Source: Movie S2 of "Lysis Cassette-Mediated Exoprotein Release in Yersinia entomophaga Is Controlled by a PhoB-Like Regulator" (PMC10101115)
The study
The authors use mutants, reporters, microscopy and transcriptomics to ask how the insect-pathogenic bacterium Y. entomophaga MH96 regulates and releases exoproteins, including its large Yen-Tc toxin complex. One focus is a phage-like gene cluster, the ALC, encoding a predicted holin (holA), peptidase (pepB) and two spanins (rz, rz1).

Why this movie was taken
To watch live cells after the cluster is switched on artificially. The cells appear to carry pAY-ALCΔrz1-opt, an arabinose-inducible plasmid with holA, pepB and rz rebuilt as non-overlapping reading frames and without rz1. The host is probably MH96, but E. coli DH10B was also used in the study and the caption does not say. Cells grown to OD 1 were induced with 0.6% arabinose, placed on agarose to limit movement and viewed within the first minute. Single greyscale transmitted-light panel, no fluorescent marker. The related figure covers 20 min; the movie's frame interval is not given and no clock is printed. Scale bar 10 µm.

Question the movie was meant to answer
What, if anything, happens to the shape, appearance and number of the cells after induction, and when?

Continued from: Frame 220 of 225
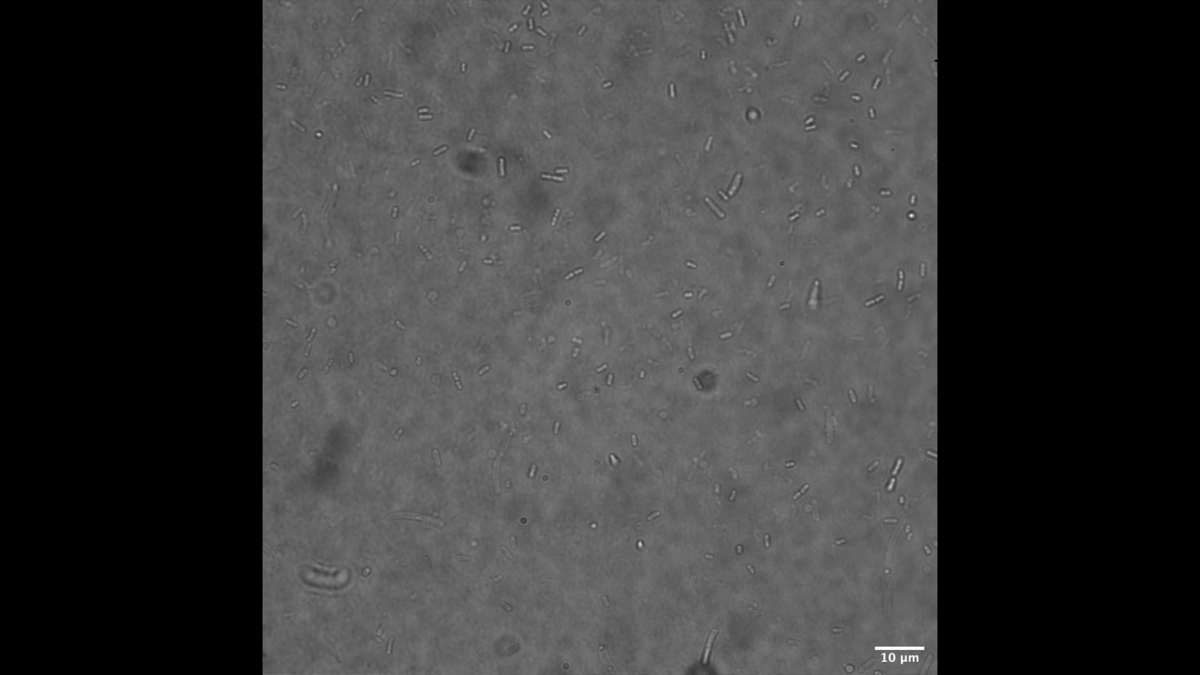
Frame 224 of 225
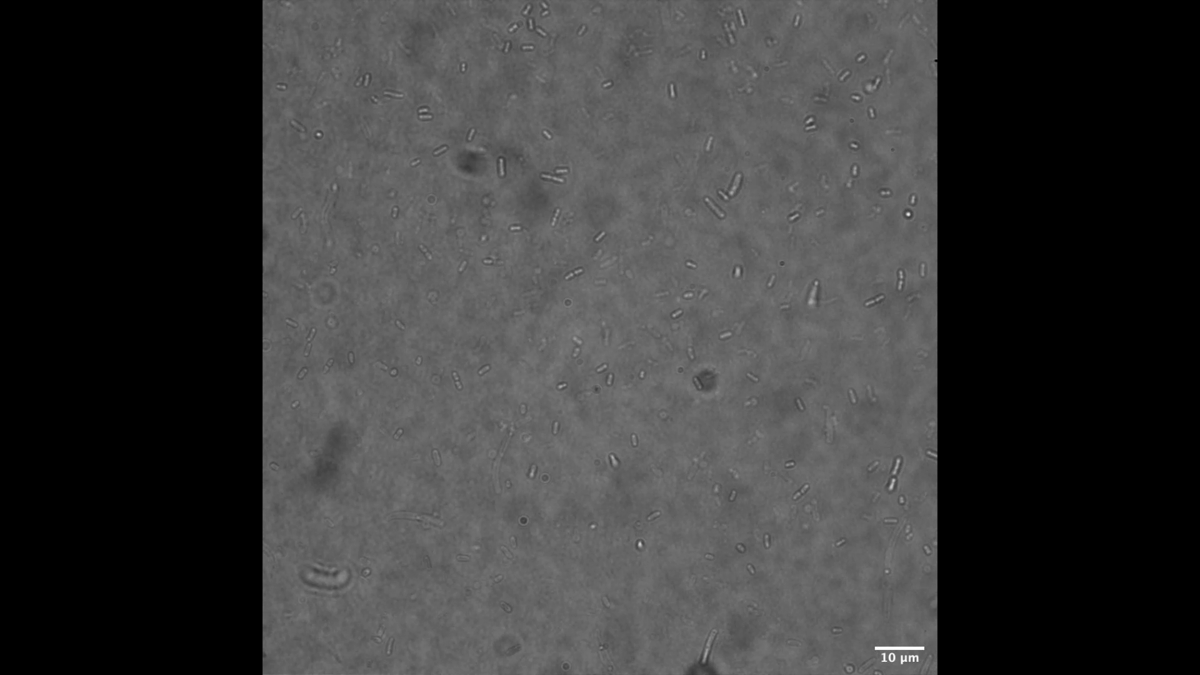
Cells are still emptying individually. A short rod near the upper left edge vanishes almost completely within one step at about frame 222, and a short rod in the upper right pales in place a step later, while the crisp rod immediately to its left does not change. Both suggest leakage of dense cytoplasm over a focus shift, though the second fading is modest and only briefly followed.

One rounded remnant also bursts. Left of centre, half of an already pale pair has swollen into a round body, which disappears between frames 221 and 222. A bounding membrane that holds after the wall has gone and then ruptures would explain this, so rounding can be a step on the way to full lysis. Other small pale spheres persist unchanged.

The remaining changes are mechanical. The round free body near the top travels about 16 µm per step past settled cells and then appears short and elongated, probably a tumbling cell carried by flow. The bright round cell near the right edge briefly lengthens and becomes round again, most likely an upright rod held at one pole. The tethered long cell stays pale. Intact rods, elongated ghosts and a few spheres coexist, with no completed division. Without an uninduced control, the movie alone cannot attribute this to the cluster.

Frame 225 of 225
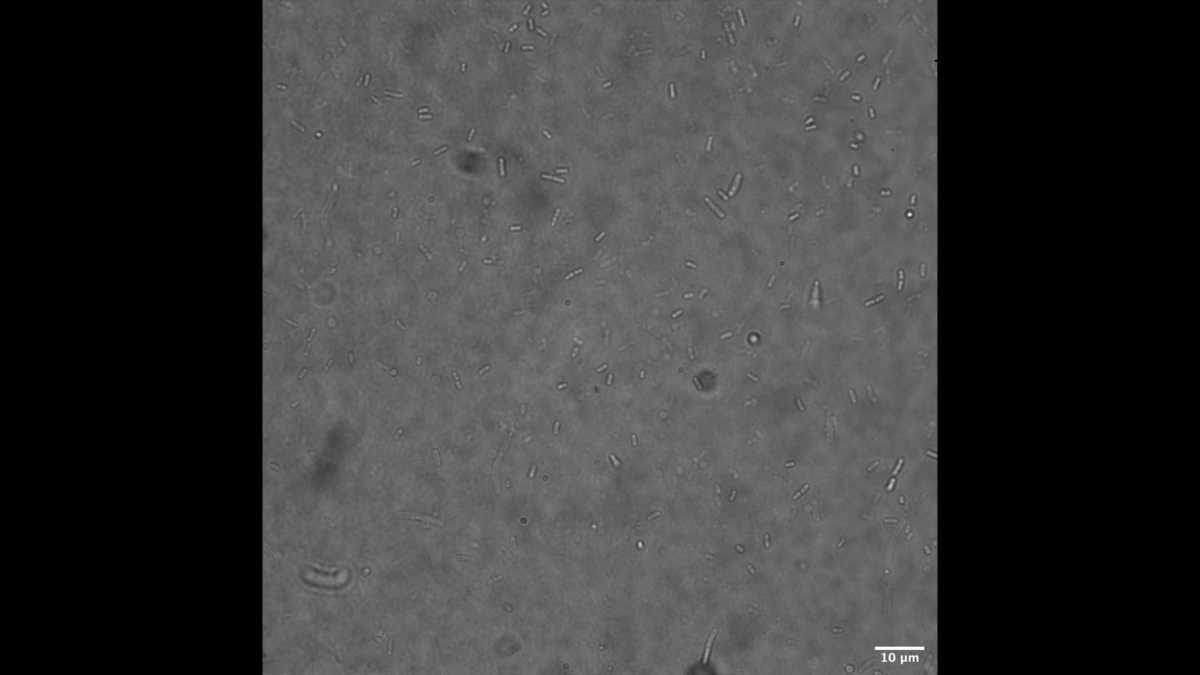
One more settled cell empties in this last step: a short rod near the upper centre, clear until now, drops to a barely visible outline, although no later frame can show that it lasts. The short rod in the upper right that had just faded stays pale beside its crisp neighbour, which modestly strengthens loss of dense cytoplasm over a focus change. The population ends as a mixture of refractive rods, pale elongated ghosts and a few small pale spheres.

Flow accounts for the main movement. The free cell that had just looked elongated travels about 14 µm and appears round again, best explained by a rod tumbling end-on and not by wall loss. A blurred body moves about 10 µm off a settled rod in the upper right, leaving that rod intact. The tethered long cell swings slightly and stays pale.

Across the movie, cells emptied individually, few at first and more from about frame 40, while many survived to the end. Staggered holin triggering would explain this. The side blebs and spheres fit a cut wall with an outer membrane that persists without Rz1, whereas rod-shaped ghosts are also left by complete lysis in lambda [PMC10865782]; neither the failed layer nor PepB activity is visible.

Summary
In phage lysis systems, holin collects silently in the inner membrane, then lets a wall-cutting enzyme (here predicted PepB) reach the peptidoglycan. Spanins finish the outer membrane, but Rz1 is missing here. Only frame numbers give time, and every third frame is a repeat, so the 225 frames hold about 150 exposures.

A few pale outlines were present at frame 1. The first settled cell emptied between frames 9 and 18, and emptying became regular from about frame 40, while flow moved loose cells. Of about 300 settled positions followed from the start, roughly 5% had lost contrast by frame 53, 10% by 84, 25% by 125, 43% by 172 and 57% at the end, including some detachment. The large curved filament paled by frame 125, the kinked filament at about 149–153, the lower-left filament from about 193, and probably the tethered cell by 212. Most ghosts stayed elongated, then frayed or faded; some blebbed from the side or contracted to small pale spheres. By frame 225 intact rods, ghosts and spheres coexisted. Staggered holin triggering fits this, though uneven plasmid expression could contribute.

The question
The movie answers much of it. Cells lose refractive contrast individually, some within one frame and others over tens of frames, from frames 9–18 to 225. Shape mostly persists as an elongated ghost, which complete lysis also leaves in lambda [PMC10865782]. A minority, at least ten settled cells, end as or carry a lasting pale round body; Y. entomophaga cells lacking both spanins can likewise become spheroplasts [PMC10847048]. One round body burst near the end. Fewer than half of the original settled positions stay refractive. No settled pair clearly completes division. The timing in minutes is unknown. Companion Movie S1 lost only about 6% of its settled positions by the same measure, but its construct is not known here, so it cannot serve as the control. The movie therefore cannot attribute the emptying to the cluster or separate HolA, PepB and Rz.

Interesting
1. Some long cells lengthen before emptying. The lower-left filament grows by about 10% by frame 190, and the kinked filament extends slightly over frames 119–147, although an earlier jump there is probably its end tilting into focus. The few short survivors that could be measured change little. Growth may continue until the trigger, or wall weakening may allow stretching. Confidence is moderate for the first filament; measure lengths against uninduced cells and label new peptidoglycan with a fluorescent D-amino acid.

2. Touching partners often empty separately (from about frame 36, and at 147, 172 and 190). Closed septa would let each cytoplasm trigger alone. HolA also needed raised pH in other work [PMC10847048], so local pH could contribute. Confidence is high for the difference, moderate for the cause; combine a membrane-potential dye with a fluorescent plasmid-expression reporter.

3. Blebs open on the side of short and long cells (frames 102, 137, 142, 146 and 198), and some blebs or remnants become lasting spheres. A hole in the wall under a surviving outer membrane would explain both. Confidence is high for the blebs, moderate for the cause; image membrane and wall dyes, comparing plasmids with and without rz1 and with inactive PepB.

